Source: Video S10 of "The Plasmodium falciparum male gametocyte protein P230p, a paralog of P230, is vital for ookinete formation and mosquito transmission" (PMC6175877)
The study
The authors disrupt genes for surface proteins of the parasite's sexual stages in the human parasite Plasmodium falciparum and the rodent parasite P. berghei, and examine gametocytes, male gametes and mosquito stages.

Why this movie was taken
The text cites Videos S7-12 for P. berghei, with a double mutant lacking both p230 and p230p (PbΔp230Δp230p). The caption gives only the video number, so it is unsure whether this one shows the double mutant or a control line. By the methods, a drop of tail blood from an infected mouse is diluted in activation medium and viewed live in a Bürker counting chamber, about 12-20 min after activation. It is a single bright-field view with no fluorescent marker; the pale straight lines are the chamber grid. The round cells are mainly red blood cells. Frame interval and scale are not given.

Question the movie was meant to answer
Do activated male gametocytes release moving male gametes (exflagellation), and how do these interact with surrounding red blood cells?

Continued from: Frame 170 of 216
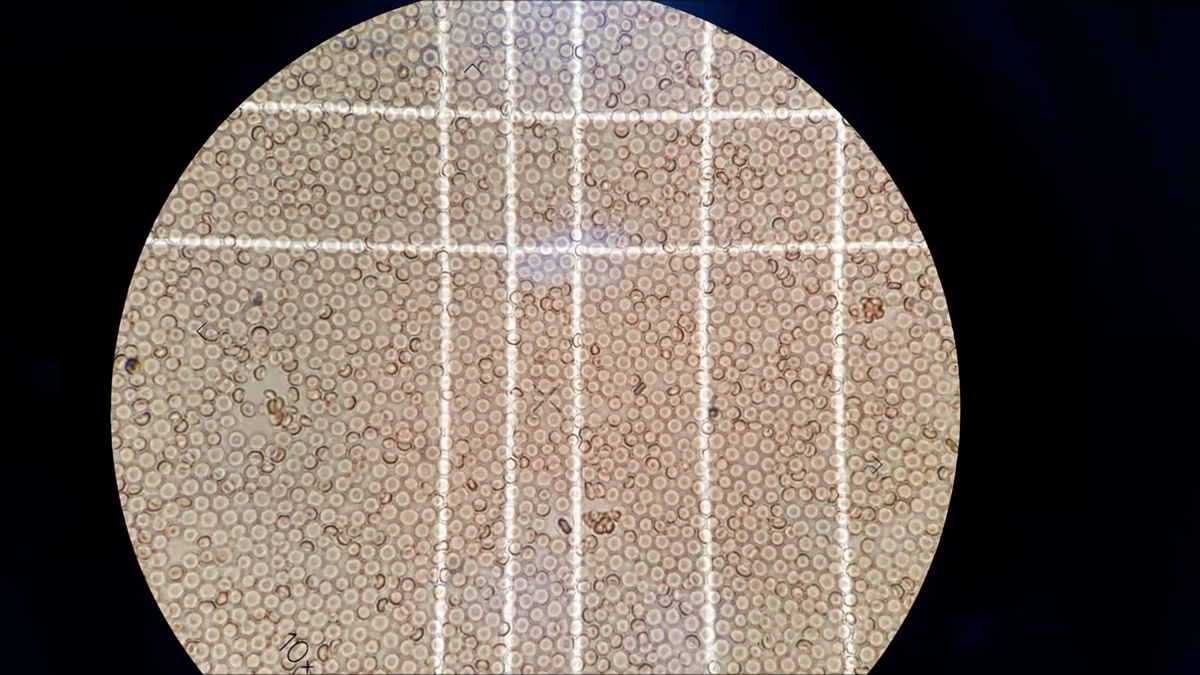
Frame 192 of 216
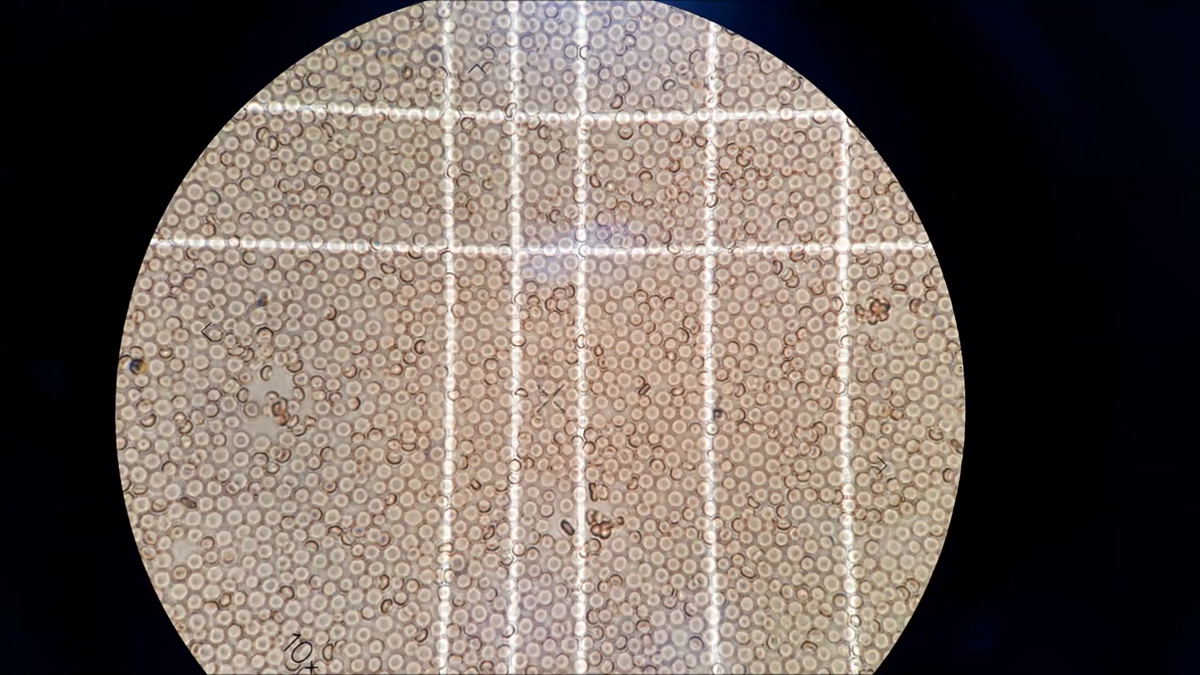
The left-hand group holds its newly contacted red cell only loosely. The cell stays edge-on against the group and points outward like a spoke around frame 178, then lies flat again by about frame 186 while remaining beside the group. That fits a flagellum pulling on one part of the cell and then easing, but lasting attachment is not shown.

The right-hand cluster's red cells keep the lobed rosette for much of the interval, then skew late into a slanted pile with cells extending to the left. Nothing visibly breaks away, so this looks like another pull on tethered cells rather than the end of the centre. In the lower cluster, the pile stays compact and sends out a thin arm to its right late on. The edge-on red cell above it is dark and distinct again, so its earlier tilt was temporary and not capture.

The red cell below the left-hand group that had tipped back almost flat stands up again within about four frames, near frame 189. A second abrupt tipping at the same place suggests something local acting on this one cell, such as a gamete or a parasite beneath it, but an unstable cell in moving fluid would look the same, and no gamete is resolved.

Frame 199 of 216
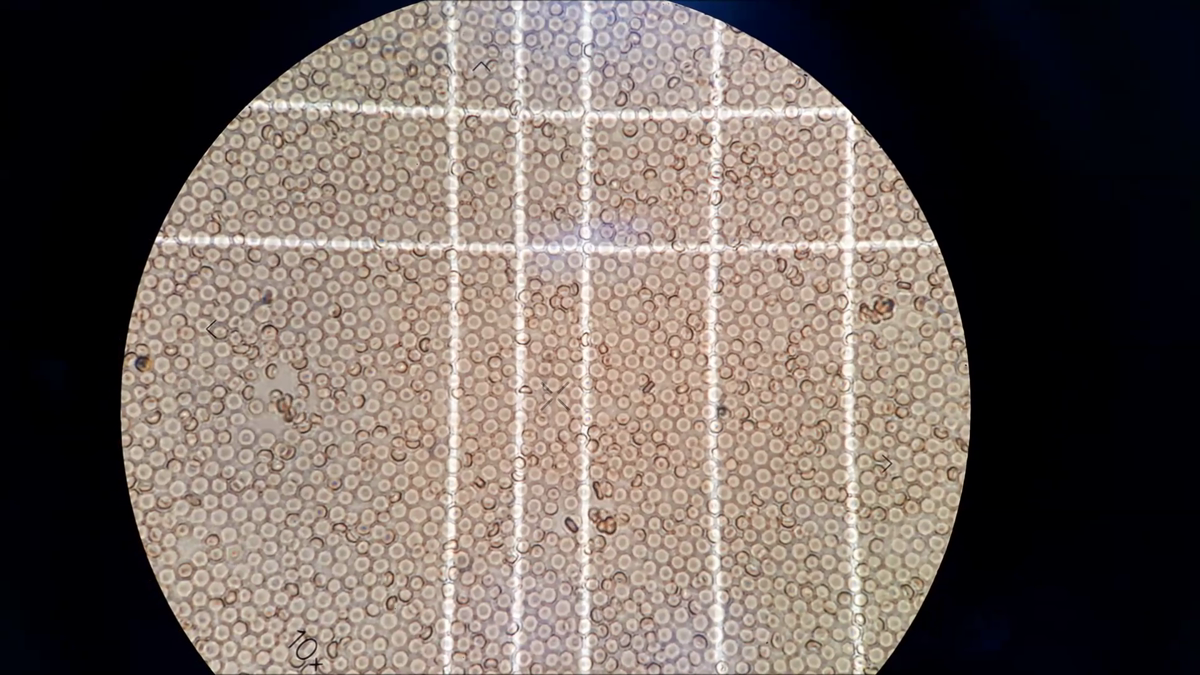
The right-hand cluster is still being driven from within, probably by flagella pulling on red cells around one parent cell. Over this short interval its lobes shift and partly close up, ending as a slanted pile with two cells still extending to the left. No red cell visibly leaves, while the flat layer and the loose edge-on neighbours hold their places, so the grip remains local.

The red cell tipped up below the left-hand group is settling back: it stays dark until about frame 195 and is a paler, half-tilted oval by the end. It relaxes more slowly than it was tipped, as expected if a brief force stood it up and it then fell back passively. A passing gamete could do that without holding on, but so could local fluid movement, and no gamete is resolved.

The lower pile stays compact while the thin arm on its right tips flatter. The left-hand group keeps rearranging at about three times the level of the flat layer, and the cell it contacted earlier lies flat beside it.

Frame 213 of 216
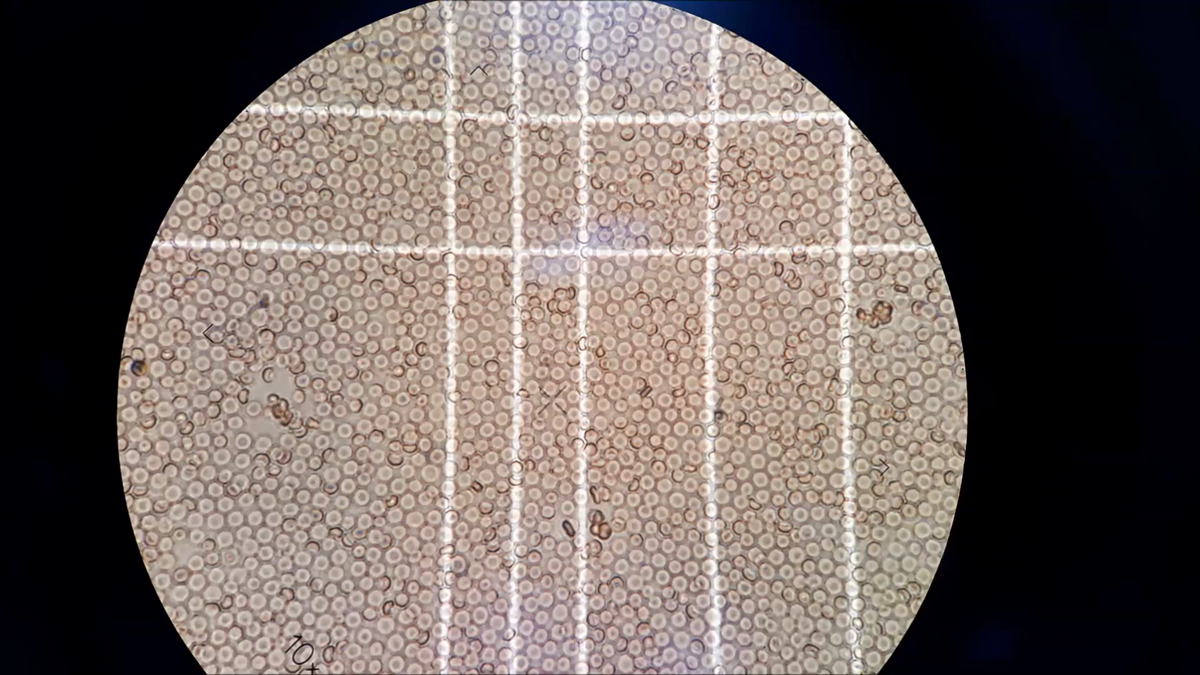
The right-hand cluster's red cells are still being pulled around a common centre, probably by flagella beating on one parent cell. The main pile gathers into a rounded, lobed core while its two left-hand cells stay out on a short stalk, with no clear loss of cells. The rounded, lobed form has now returned several times, as expected if the same cells stay tethered. Its edge-on neighbours keep their places.

The lower pile becomes narrower, ending as two main bodies with a paler cell on top. Its right arm has tipped flat against the discs beside it, so it may have been let go or simply turned over. The edge-on cell above the pile does not join. The left-hand group remains a slanted chain along its gap and keeps moving, and the half-tilted cell below it settles nearly flat.

Close to the movie's end, activity has persisted at three sites. This supports exflagellation with sustained, local grip on red cells. It does not show that gametes were released, because none is resolved, and with the genotype uncertain it cannot say whether P230 and P230p are needed for that grip.

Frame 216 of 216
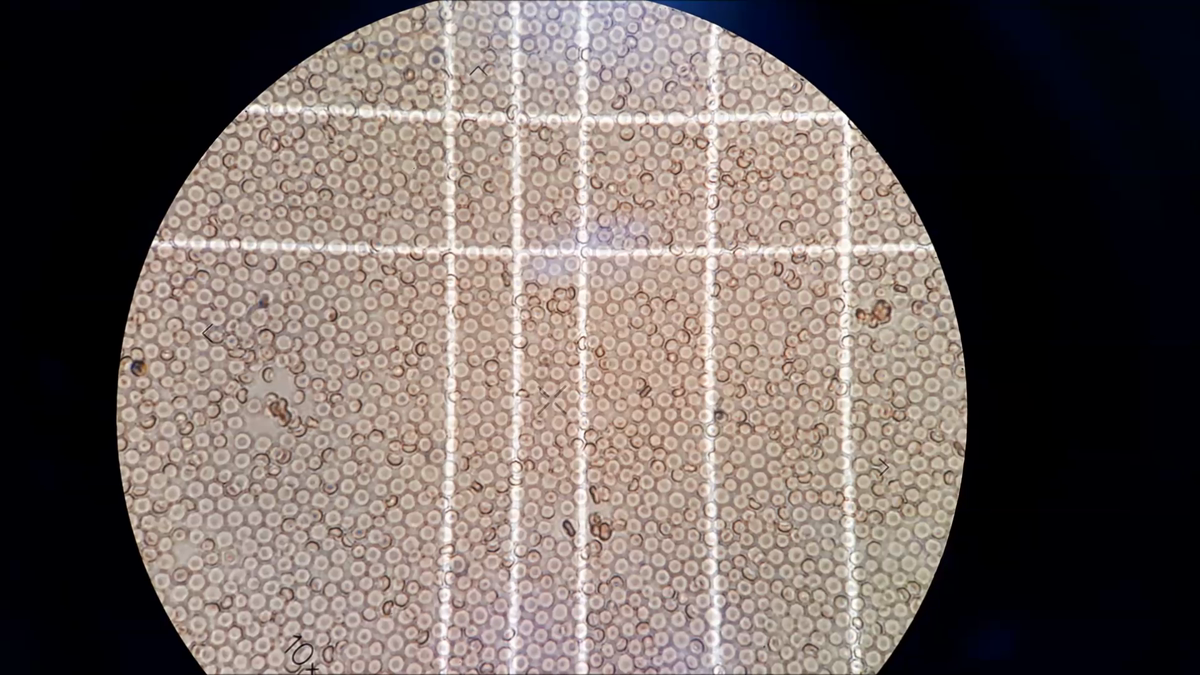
The red cells in all three clusters are still being shifted in the movie's last moments, so flagella are probably still beating there when recording stops. In the lower cluster the two main bodies rotate against each other and the paler cell on top turns, but the pile stays narrow; a disc on its right still touches it. The right-hand rosette changes only slightly, its lobes shifting while the cells at its left stay joined. The left-hand group's core cells slide over one another a little.

The whole movie thus supports exflagellation with persistent, short-range grip on red cells. If this is the double mutant, that would suggest neither P230 nor P230p is essential for such grip in this species, but a control would say nothing on that point. Earlier work fits that reading for P230: *P. falciparum* males lacking it form fewer exflagellation centres, whereas in *P. berghei* about 80% of exflagellating males lacking it form centres, close to the 85% of wild type, yet they hardly attach to females (PMC2851734). Free gametes were never resolved here.

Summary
Activated *P. berghei* male gametocytes are known to build axonemes and release flagellated gametes, whose beating and adhesion gather red cells into exflagellation centres. Frame interval is not given, so times are frame numbers. Three clusters of tilted red cells were present at frame 1, and all three moved from the first frames to frame 216, mostly three to eight times as much as the flat layer from frame to frame (less clearly above it before frame 23, when the image is unsteady). The right-hand pile fanned out lower-left cells by about frame 45, kept cells extended there to the end, and formed a lobed rosette repeatedly (frames 133, 150, 170). The lower pile was an upright block at frame 36, had two arms at frame 133, and was narrow at frame 216. The left-hand group loosened by frame 63 and regathered by frame 88. A flat cell then slid to its side, flipped edge-on at about frame 170 and lay flat again by 186. Most flat neighbours stayed put, so force probably arose inside the clusters, from beating flagella tethered to red cells.

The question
The movie answers it partly. Exflagellation is well supported though indirectly: red cells in three clusters are repeatedly rearranged (compare frames 36, 133, 192 and 216) while the surrounding layer holds its place. Interaction with red cells is also supported, because the clusters stay together under this agitation, although red-cell stickiness could contribute. Release of swimming gametes is not shown, since no gamete or parent parasite is resolved. Initial formation of the clusters was not seen. The genotype is uncertain: if this is the double mutant, P230 and P230p are not essential for exflagellation or this grip in *P. berghei*; if a control, it says nothing about them. Earlier work found that *P. berghei* males lacking P230 alone form centres about as often as wild type, unlike *P. falciparum* (PMC2851734).

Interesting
1. Reach is short but not zero. An edge-on cell beside the lower pile swung toward it and back (frames 12 to 36), and one flat cell was drawn against the left-hand group (about frames 125 to 170), yet other edge-on cells about a cell's width away were never captured. Flagella may still be attached to the parent and touch only what comes within their length. Confidence is moderate. High-speed, high-magnification imaging with labelled tubulin, started before cluster formation, would test this.

2. One red cell below the left-hand group tipped edge-on around frame 65, stayed upright until about frame 140, settled nearly flat by frame 185, stood up again within about four frames near 189, and settled by about frame 206. Repeated tipping at one place could mean intermittent contact with a gamete, a parasite there, or an unstable red cell. Confidence is low. Fluorescent male gametes and a non-activated sample would separate these.

3. The left-hand group loosens and regathers, and usually moves less than the lower cluster, which may reflect fewer attached flagella or weaker adhesion. Confidence is low. Flagella could be counted per centre and related to cluster cohesion, using known genotypes and an axoneme-motility inhibitor.

